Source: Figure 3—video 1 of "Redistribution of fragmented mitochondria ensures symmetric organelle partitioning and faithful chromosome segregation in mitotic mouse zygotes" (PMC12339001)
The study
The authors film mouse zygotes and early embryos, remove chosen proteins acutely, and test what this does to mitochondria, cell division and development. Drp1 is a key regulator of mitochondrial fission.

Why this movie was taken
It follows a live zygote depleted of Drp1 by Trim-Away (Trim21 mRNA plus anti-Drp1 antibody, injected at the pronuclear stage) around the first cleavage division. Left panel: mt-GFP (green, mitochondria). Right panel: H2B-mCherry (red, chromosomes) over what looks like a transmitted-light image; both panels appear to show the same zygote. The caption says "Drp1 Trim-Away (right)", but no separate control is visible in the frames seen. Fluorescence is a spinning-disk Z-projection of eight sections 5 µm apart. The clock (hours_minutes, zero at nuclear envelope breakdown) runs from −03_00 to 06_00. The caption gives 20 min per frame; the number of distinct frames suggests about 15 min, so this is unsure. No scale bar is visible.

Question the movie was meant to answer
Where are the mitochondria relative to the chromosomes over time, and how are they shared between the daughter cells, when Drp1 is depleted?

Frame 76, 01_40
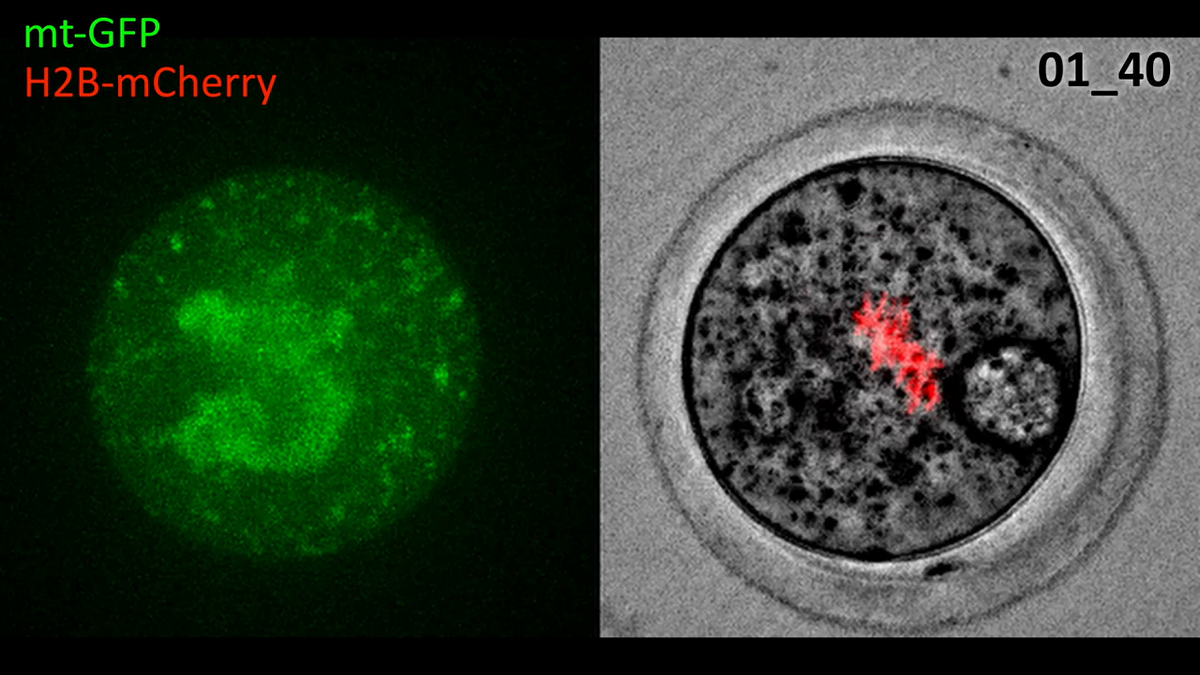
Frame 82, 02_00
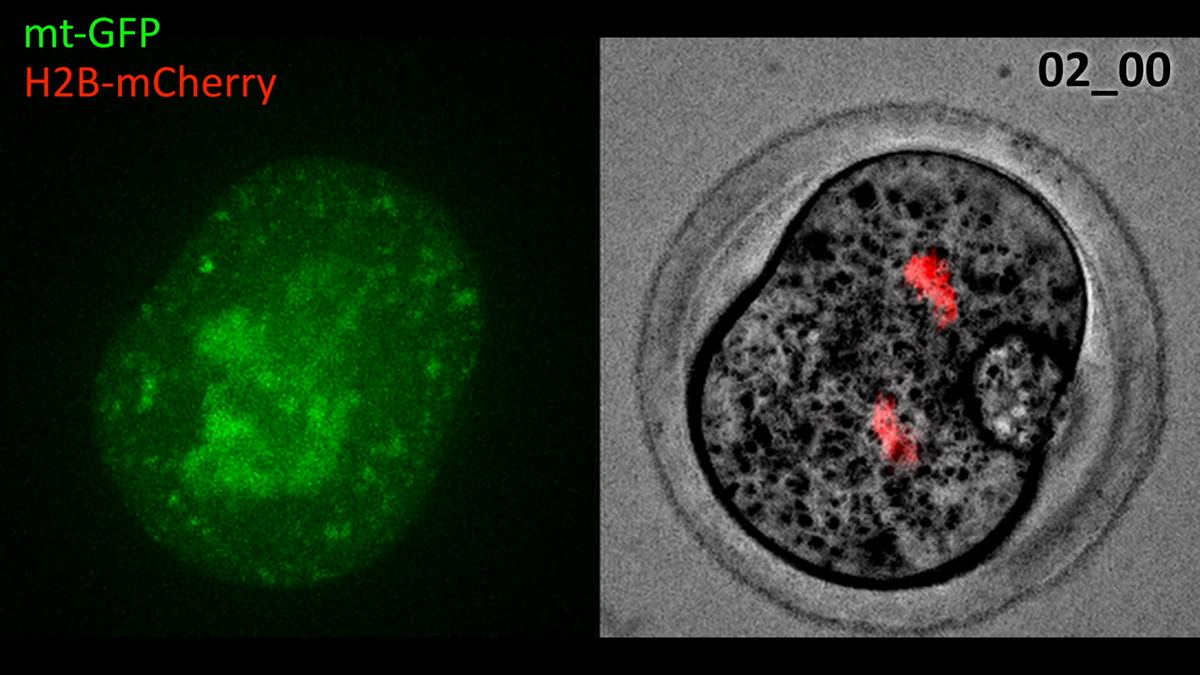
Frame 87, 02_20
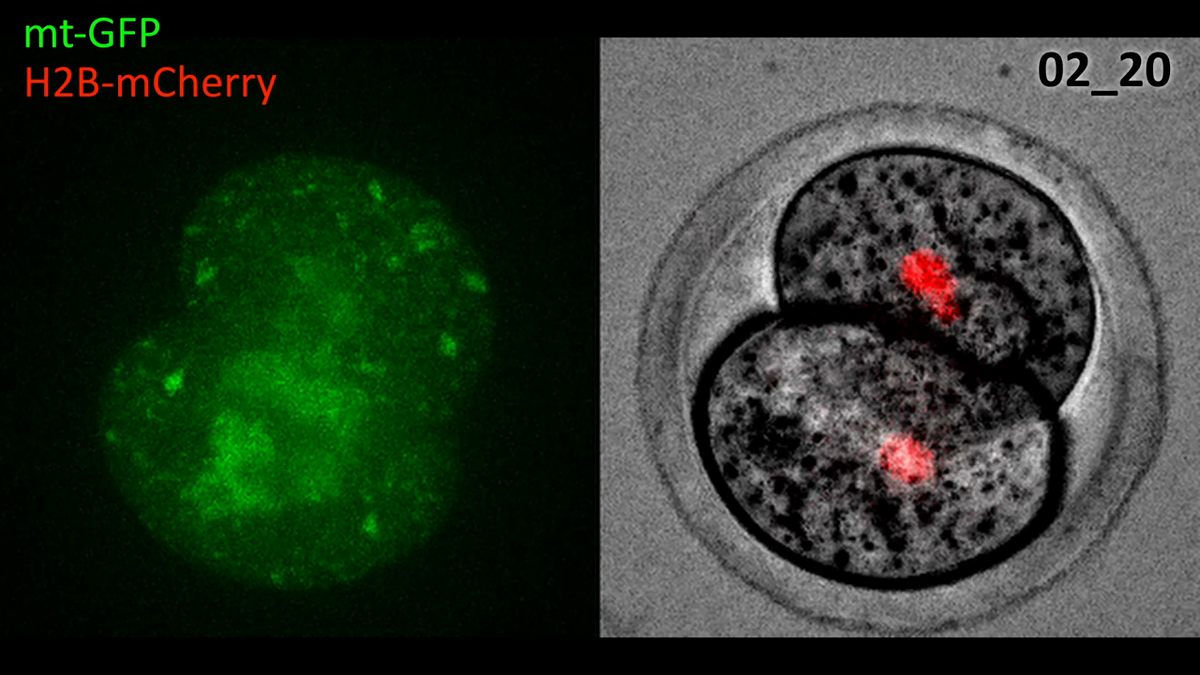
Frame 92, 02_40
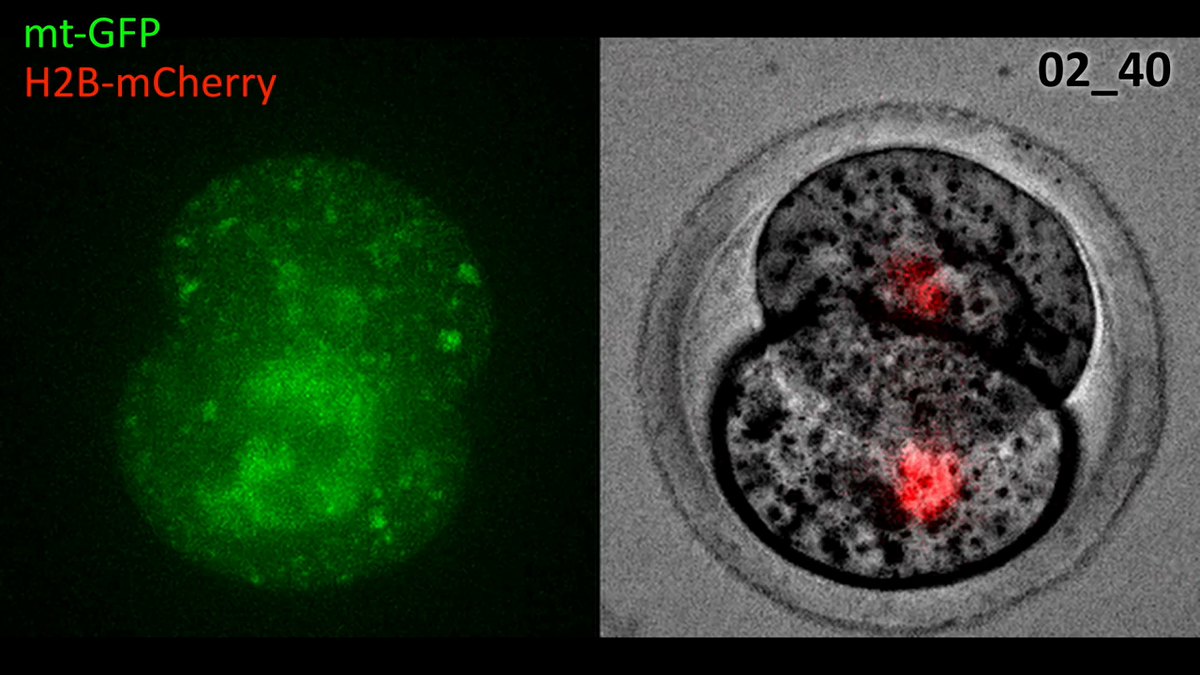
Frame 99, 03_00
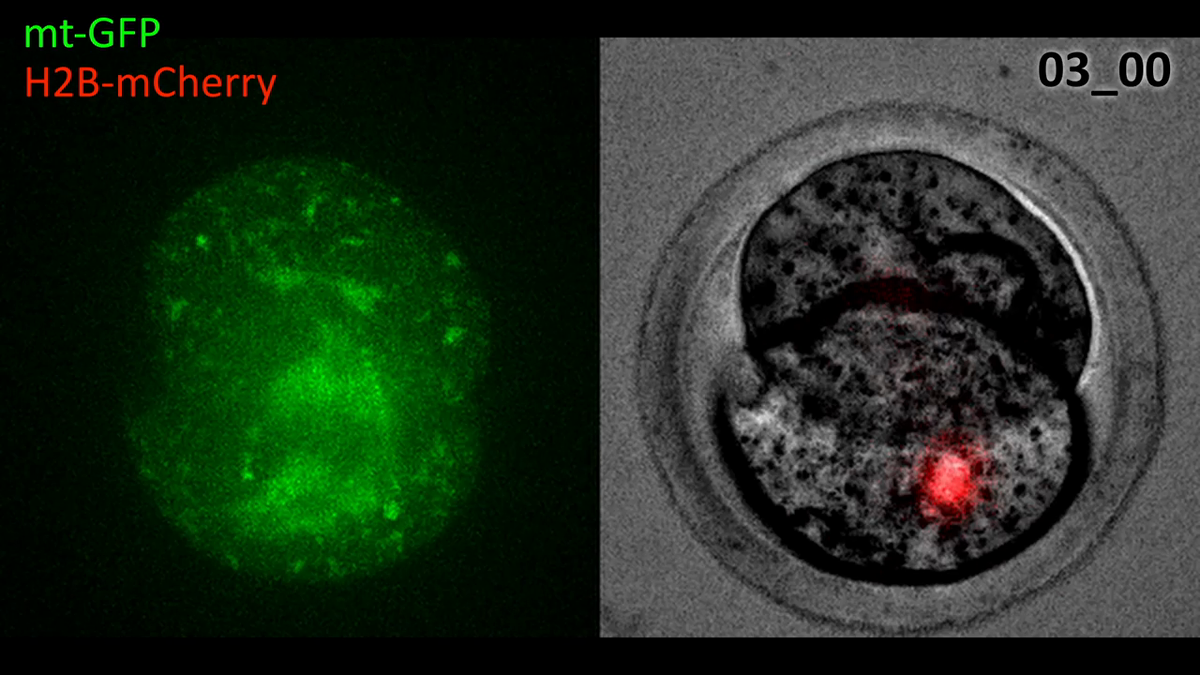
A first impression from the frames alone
The chromosome sets separate obliquely to their own long axes. Seen: at 02_00 the two H2B-mCherry sets are parallel to each other, but do not face each other squarely. By eye, each set's long axis lies roughly halfway between parallel and perpendicular to the line joining them, so the sets look slid past one another. At 01_40 the plate had nearly the same tilt. The furrow plane seems to lie at an intermediate angle. Known: chromatids normally part at right angles to the plate, and a round plate stays perpendicular to its spindle axis even in projection. Inference: two parental spindles that are imperfectly parallel, or a stiff lopsided mitochondrial mass beside one half, may shear the spindle during elongation. The alternative is projection of an elongated, two-genome plate whose spindle is tilted in depth. The notes record parallel sets but not this offset.

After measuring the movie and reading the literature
Chromosome halves part aslant, possibly a viewing effect
In one mouse egg lacking the mitochondrial fission protein Drp1, the two chromosome sets look as if they slid past one another while separating, but the movie is flattened and the sets seem to lie at different depths, so a tilted, elongated plate could explain it and a real slide cannot be tested.

The test that would settle this, measuring the plate and the spindle poles in three dimensions, cannot be run on a projected movie without a spindle label. What follows is one embryo.

When a cell divides, each chromosome set normally leaves at right angles to the plate. In this Drp1-depleted zygote it does not look that way. At 02_00 the sets point about 55° and 63°, the line joining them about 106°, so they lie 36-54° from that line rather than 90°, at all four thresholds. Frames 82-86 repeat one acquisition. Twenty minutes later the upper set is still at 43-44°, but the lower has rounded up and is not clearly oblique. The furrow drawn in Fig 3A has a normal between the plate normal and the joining line. So the angle is real in the image: 1 of 1 comparable Drp1-depleted anaphases, 0 of 1 control and 0 of 1 Myo19-depleted. With these counts nothing can be said about Drp1.

Depth may explain it. The lower set has half the upper's signal at 02_00, whereas the control's are equal, and the upper set nearly vanishes at 03_00 and returns. That suggests, without measuring, a spindle tilted in depth. If separation is exactly square, narrow ribbon-like plates put both sets this obliquely in 19-55% of views with the observed shape; a broader plate never does. Because the true width is unknown, projection is possible, not proven. The control also looks tilted and is near square, which counts against it.

The biological readings are weaker but not excluded. Mouse zygotes assemble two parental spindles that must align (PMC8563290), and 17 of 31 Drp1-depleted zygotes in the paper had separate spindles. Yet the plate's lobes do not lie where staggered square plates would, and the control plate is two-lobed by the same test. A mitochondrial obstacle was tested: the lower set ended among mitochondria about as dense as where square separation would have put it (84th against 88th percentile, then 86th against 86th), so there is no sign that it was steered away. Rigid in-plane rotation, known in compressed mouse zygotes (PMC11194556), would have turned the sets, which kept the plate's angle; turning in depth is open.

The paper shows this frame in Fig 3A and, in the passages read, does not comment on it. The observation stands; the shear reading is untested, and a viewing effect is the likeliest single explanation, at about even odds.

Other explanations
1. Real oblique separation from staggered or non-parallel parental half-spindles: about 0.25. For: mouse zygotes build two spindles that must align (PMC8563290); 17 of 31 Drp1-depleted zygotes had two independent spindles. Against: two lobes are favoured in the control plate too; the lobes point 61° and 75°, not the ~15° that square staggered plates would give. Test needed: tubulin and poles; not possible here.
2. Mitochondrial mass deflects one half-spindle: about 0.08. For: the brightest mitochondria lie to the lower-left of the plate. Against, tested: the lower set did not end in a mitochondria-poor place. Local mt-GFP is at the 84th percentile of the cell where it went and the 88th where square separation would have put it before anaphase, and 86th against 86th at 02_00; for the upper set 68th against 66th, then 74th against 63rd. The control gave 76th against 84th for its lower set before anaphase, a bigger gap. Projection limits this test.
3. Cell or spindle reorientation between 20-min samples: about 0.12. Whole-cell rotation at furrowing is known in compressed mouse zygotes (PMC11194556). Against a rigid in-plane turn: the sets keep the plate's angle. The vacuole could not be tracked to 02_00 (match score 0.45), so it is no evidence either way. Turning in depth remains possible.
4. Other, unassigned: about 0.05.

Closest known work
Nearest: PMC8563290 (opened, passages), dual spindles in bovine zygotes. Same: two parental spindles must align before parallel anaphase; misalignment sends genomes in different directions; offset between metaphase plates is reported. Different: species, and no oblique separation of one joined plate in the passages read.
PMC12339001 (source, opened, passages): same embryo in Fig 3A; failed spindle assembly after Drp1 loss, no angle between plate and separation line.
PMC11194556 (opened, passages): compressed mouse zygotes rotate, spindle included, during furrowing; different, because here the sets keep their angle.
PMC11199590 (opened, passages): human zygotes, low-aspect dual spindles and multinucleation; no skew in the passages read.
Reichmann 2018 did not come up in search and was not read.
Left as new: only an unexplained projected angle in one zygote.

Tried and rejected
Threshold artefact: result stable at four thresholds. Rigid in-plane rotation: set angles unchanged. Staggered square plates: lobe angles wrong, and two lobes in the control too. Deflection away from mitochondria: local mt-GFP test gave no clear support; my earlier statement that the lower set avoids the mass is withdrawn. Vacuole as a rotation marker: tracking failed, so the earlier by-eye claim is withdrawn. Depth tilt from projected set separation: abandoned, because cell size depends on threshold. Projection of a broad plate: cannot give the angle.

